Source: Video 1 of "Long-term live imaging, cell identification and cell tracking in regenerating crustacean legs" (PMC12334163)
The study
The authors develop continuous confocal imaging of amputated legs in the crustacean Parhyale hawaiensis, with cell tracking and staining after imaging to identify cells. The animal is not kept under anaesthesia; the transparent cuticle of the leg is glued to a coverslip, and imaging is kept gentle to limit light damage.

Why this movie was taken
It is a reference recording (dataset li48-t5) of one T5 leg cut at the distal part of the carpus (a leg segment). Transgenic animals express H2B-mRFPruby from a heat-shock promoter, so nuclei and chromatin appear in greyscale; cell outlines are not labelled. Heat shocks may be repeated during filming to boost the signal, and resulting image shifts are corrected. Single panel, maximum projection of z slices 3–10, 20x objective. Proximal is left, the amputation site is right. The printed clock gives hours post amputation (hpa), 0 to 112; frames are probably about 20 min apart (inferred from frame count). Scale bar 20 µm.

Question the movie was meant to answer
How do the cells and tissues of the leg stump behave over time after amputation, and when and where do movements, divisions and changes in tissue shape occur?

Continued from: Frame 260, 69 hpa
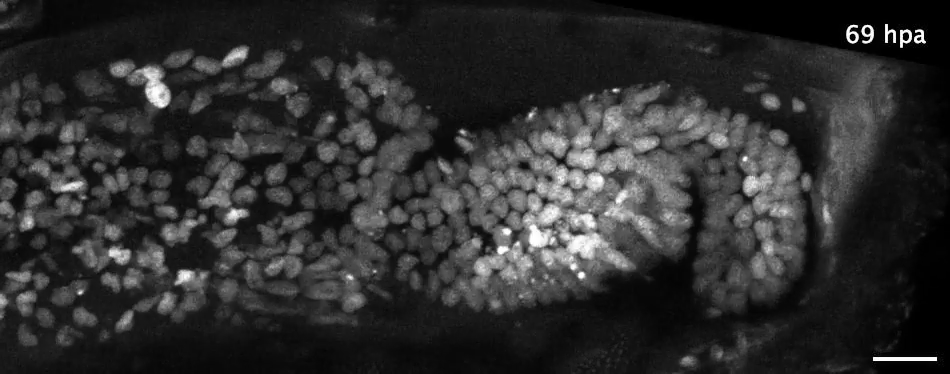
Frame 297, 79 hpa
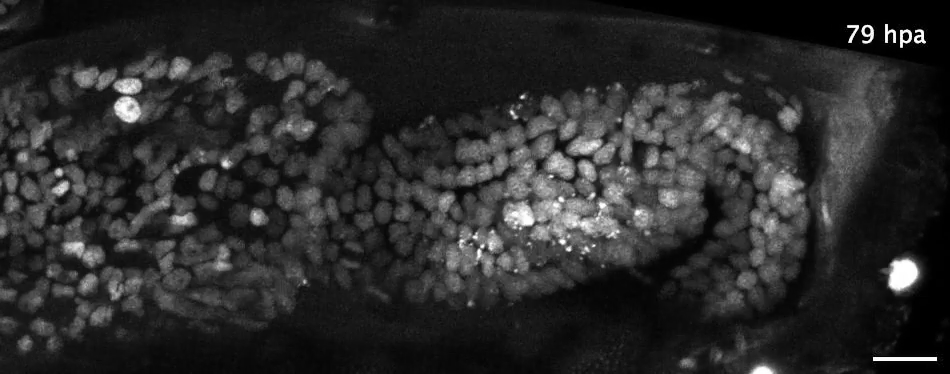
The regenerating bud is now mainly lengthening and curling into a more leg-like shape, probably with the future propodus and dactylus taking form. The carpus tissue withdraws steadily: its rounded upper shoulder moves about 20 µm proximally and the bright upper-flank nucleus about 10 µm, while the bud's distal edge stays put. This draws the constriction behind the bud into a narrower neck, perhaps the future carpus–propodus joint.

The cleft changes from straight to curved as the distal lobe narrows by roughly a quarter and its tip bends back beneath the bud, most clearly after 74 hpa. Growth in a confined tube and epithelial thinning could both contribute. By 79 hpa a thin dark line sets off a row of nuclei in the upper bud, possibly epidermis separating from inner tissue.

Division goes on while the shape is refined: paired plates appear between about 71 and 73 hpa at the bud's base, upper flank, tip and beside the inner end of the cleft, and at 77 hpa in the distal lobe itself. Each pair lasts only one 20-minute interval. Bright bodies in the bud become smaller and more scattered, as expected if phagocytes break down debris from dying cells.

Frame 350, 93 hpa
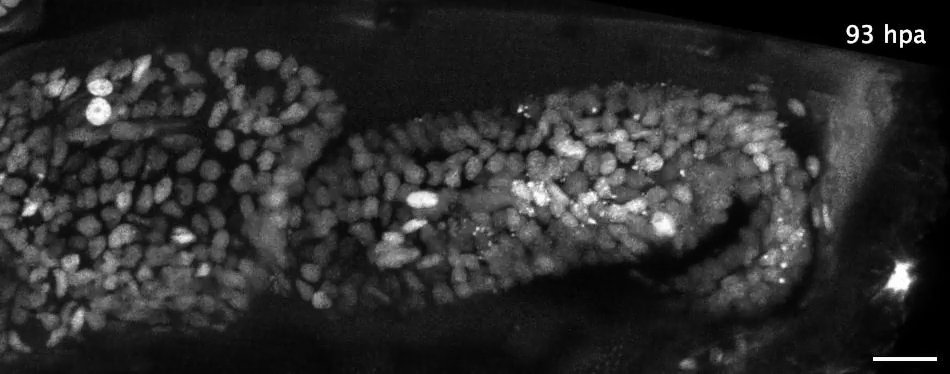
The regenerating leg is probably shifting from gross folding to refining its segments and thinning its tip, as retraction of the stump ends. The bright upper-flank pair moves about 10 µm proximally, nearly all before 88 hpa, then stays put. The carpus shoulder likewise stops withdrawing. By 93 hpa a sharp curved boundary separates the carpus from a broader bud base, which strengthens the carpus–propodus joint reading.

The inner end of the distal cleft shifts about 10 µm distally while the tip's edge holds still. The lobe narrows by perhaps a third, as expected if the propodus grows against a thinning dactylus, though tissue rotation could look similar.

Bright bodies appear in the distal lobe from 81 hpa and are smaller and more scattered by 93 hpa, so cell death probably now helps sculpt the tip, unless phagocytes carry the debris in. Smooth, elongated bright nuclei become obvious in the proximal bud from about 89 hpa, as nuclei brighten generally after 86 hpa; a renewed heat-shock response may explain them, though differentiating or arriving internal cells are possible. Divisions are now sparse but continue, with clear anaphases in the upper bud at about 80 and 88 hpa.

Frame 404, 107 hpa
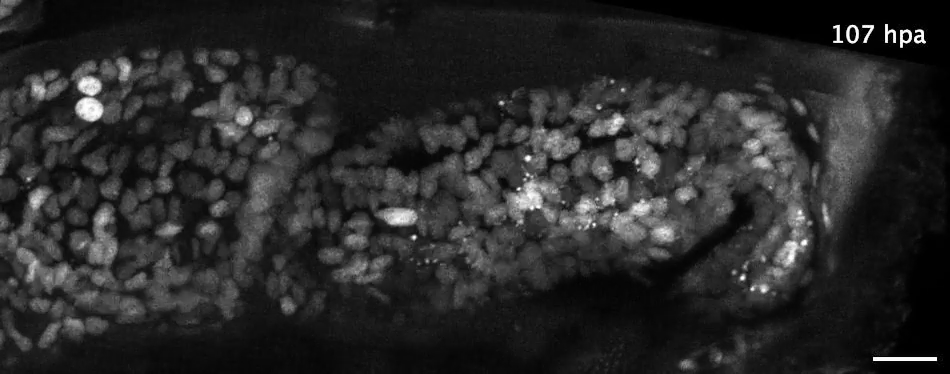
The regenerating leg has largely stopped changing its gross shape and is probably refining its interior. The carpus–bud boundary holds, the bright upper-flank pair drifts only about 3 µm proximally, and the distal edge barely moves. The cleft narrows to a slit, but the lobe no longer clearly thins.

Inside the bud, a smooth, bright nucleus, probably one cell, shuttles along the leg axis: between 93 and 104 hpa it advances and retreats several times over about 10–20 µm, often reversing within an hour or two, then drifts about 25 µm proximally from 104 to 107. The bright cluster beside it hardly shifts, so this is not whole-tissue drift. A mobile haemocyte could do this, as could a mesodermal cell; in other Parhyale legs strands of mesodermal cells with active protrusions occupy the inner space and proliferate (PMC5079749).

Cells still divide, now also in the carpus. Separating plates appear there at about 95, 99 (two cells) and 106 hpa, and at the bud's base at 98. Late growth is therefore not confined to the new tip. Bright fragments keep appearing and changing position in the lobe and lower bud, so debris clearance, and perhaps cell death, continues.

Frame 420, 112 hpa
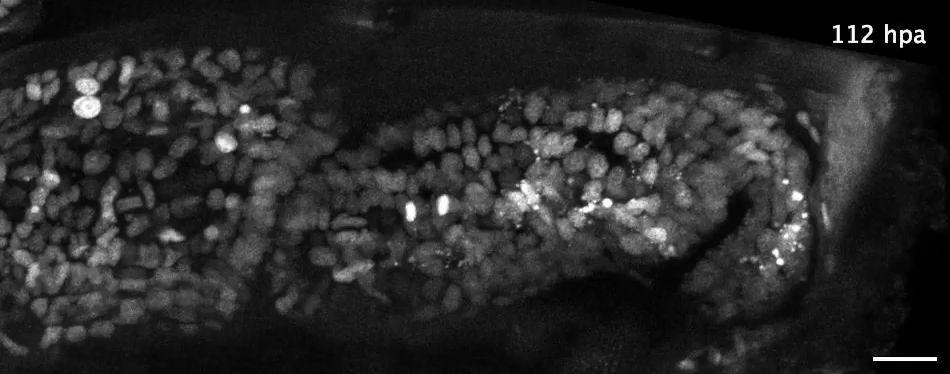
The regenerating leg holds its gross shape but still makes cells: a mobile cell inside the proximal bud now divides. Its bright, smooth nucleus drifts slightly farther proximally to 108 hpa, then moves about 15 µm back distally by 109 and stays nearly still. It turns coarse at 111 hpa as its chromatin condenses, and 20 minutes later forms a compact plate lying across the leg. By 112 hpa two parallel plates about 10 µm apart straddle that position, a late anaphase along the leg axis. I therefore weaken my haemocyte reading: the cell could equally be an internal progenitor, and its identity needs staining. Pausing before mitosis would fit a crawling cell that rounds up to divide, though its earlier pauses led to no division.

In the carpus, a fainter pair of parallel plates at 107 hpa suggests another division. In its shoulder, bright nuclei come and go within an hour. One crescent-shaped body and a later ring with a dark centre suggest mobile phagocytes carrying debris.

The carpus–bud boundary, the cleft and the upper-flank pair barely shift, and fragments persist in the distal lobe. Low-level proliferation and clearance thus accompany late refinement.

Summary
The leg stump seals its wound with migrating cells, then regrows a folded leg tip inside its old cuticle. H2B-mRFPruby shows only chromatin, so cell types remain inferred. By 6 hpa nuclei crowd inside the cut, probably haemocytes and epidermal cells. Distal and mid-carpus cells then flow unevenly toward the wound, at 2–3 µm per hour around 12–20 hpa and about 1 µm per hour from 28 to 36 hpa, with only eight clear divisions found, between 12 and 25 hpa. From 30 hpa the tissue separates from the scab, and by 43 hpa its nuclei form a columnar cap. Between 36 and 40 hpa the flow reverses: carpus tissue withdraws proximally while the bud tip nearly stays put, so the bud lengthens and a constriction, probably a joint, forms behind it. Divisions become frequent from 43 to about 60 hpa, and nuclei grow smaller and more numerous; they then continue at a lower level to the end. A distal cleft appears from 55–56 hpa, deepens by 64 and sets off a hooked lobe, perhaps the dactylus. After about 88 hpa gross shape changes little, although debris-like fragments persist and cells still divide in bud and carpus.

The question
The movie answers most of the question. Tissue movement is clear in time and place: distal convergence (13 hpa frame), detachment from the scab (35), then proximal retraction and folding (58, 112). Divisions are scattered through proximal, middle and distal carpus at 12–25 hpa, and I found none from 25 to 43 hpa. They concentrate in the bud from 43 to 60 hpa, with an anaphase in the 58 hpa frame, continue there through 80 and 88 hpa, and include the carpus at 95–107 hpa; the 112 hpa frame shows a late one. This agrees with other Parhyale recordings, in which a quiet period ends in a burst of about 20 h and proliferation then continues at a lower level (PMC5079749). Division counts are minimum estimates, because separating plates last only one or two images and the projection covers few slices. Nuclei alone cannot separate crawling from tissue pull, prove epithelial closure or identify lineages. One leg cannot show how variable this timing is.

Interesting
1. The bud lengthens largely by withdrawal of its base, and withdrawal begins before the burst of division. Between 58 and 112 hpa the carpus shoulder retreats about 50 µm and the flank pair about 34 µm, nearly all by 88 hpa. Other legs also retract proximally as epidermis leaves the cuticle, making room for growth (PMC5079749). The early start argues against the growing bud pushing the stump back; contraction or muscle pull is possible. I am confident of the motion, not its cause. Blocking myosin or cutting the tissue by laser, with membrane and cuticle labels, would test this.

2. Bright fragments accumulate in the bud from about 58 hpa and in the distal lobe from 81. Cell death may sculpt the tip, or phagocytes may carry in debris; light damage is also possible. Nuclear fragmentation behind the cap at 37 hpa shows that some such debris can form locally. Caspase and haemocyte markers, compared with unimaged legs, would help.

3. A probably single internal nucleus shuttles back and forth over about 20 µm for more than ten hours, pauses, then divides by 112 hpa. It could be a mobile mesodermal progenitor or a dividing haemocyte. The division is clear; continuous identity is only probable. Backtracking in the full z-stack and lineage staining of its daughters would decide.

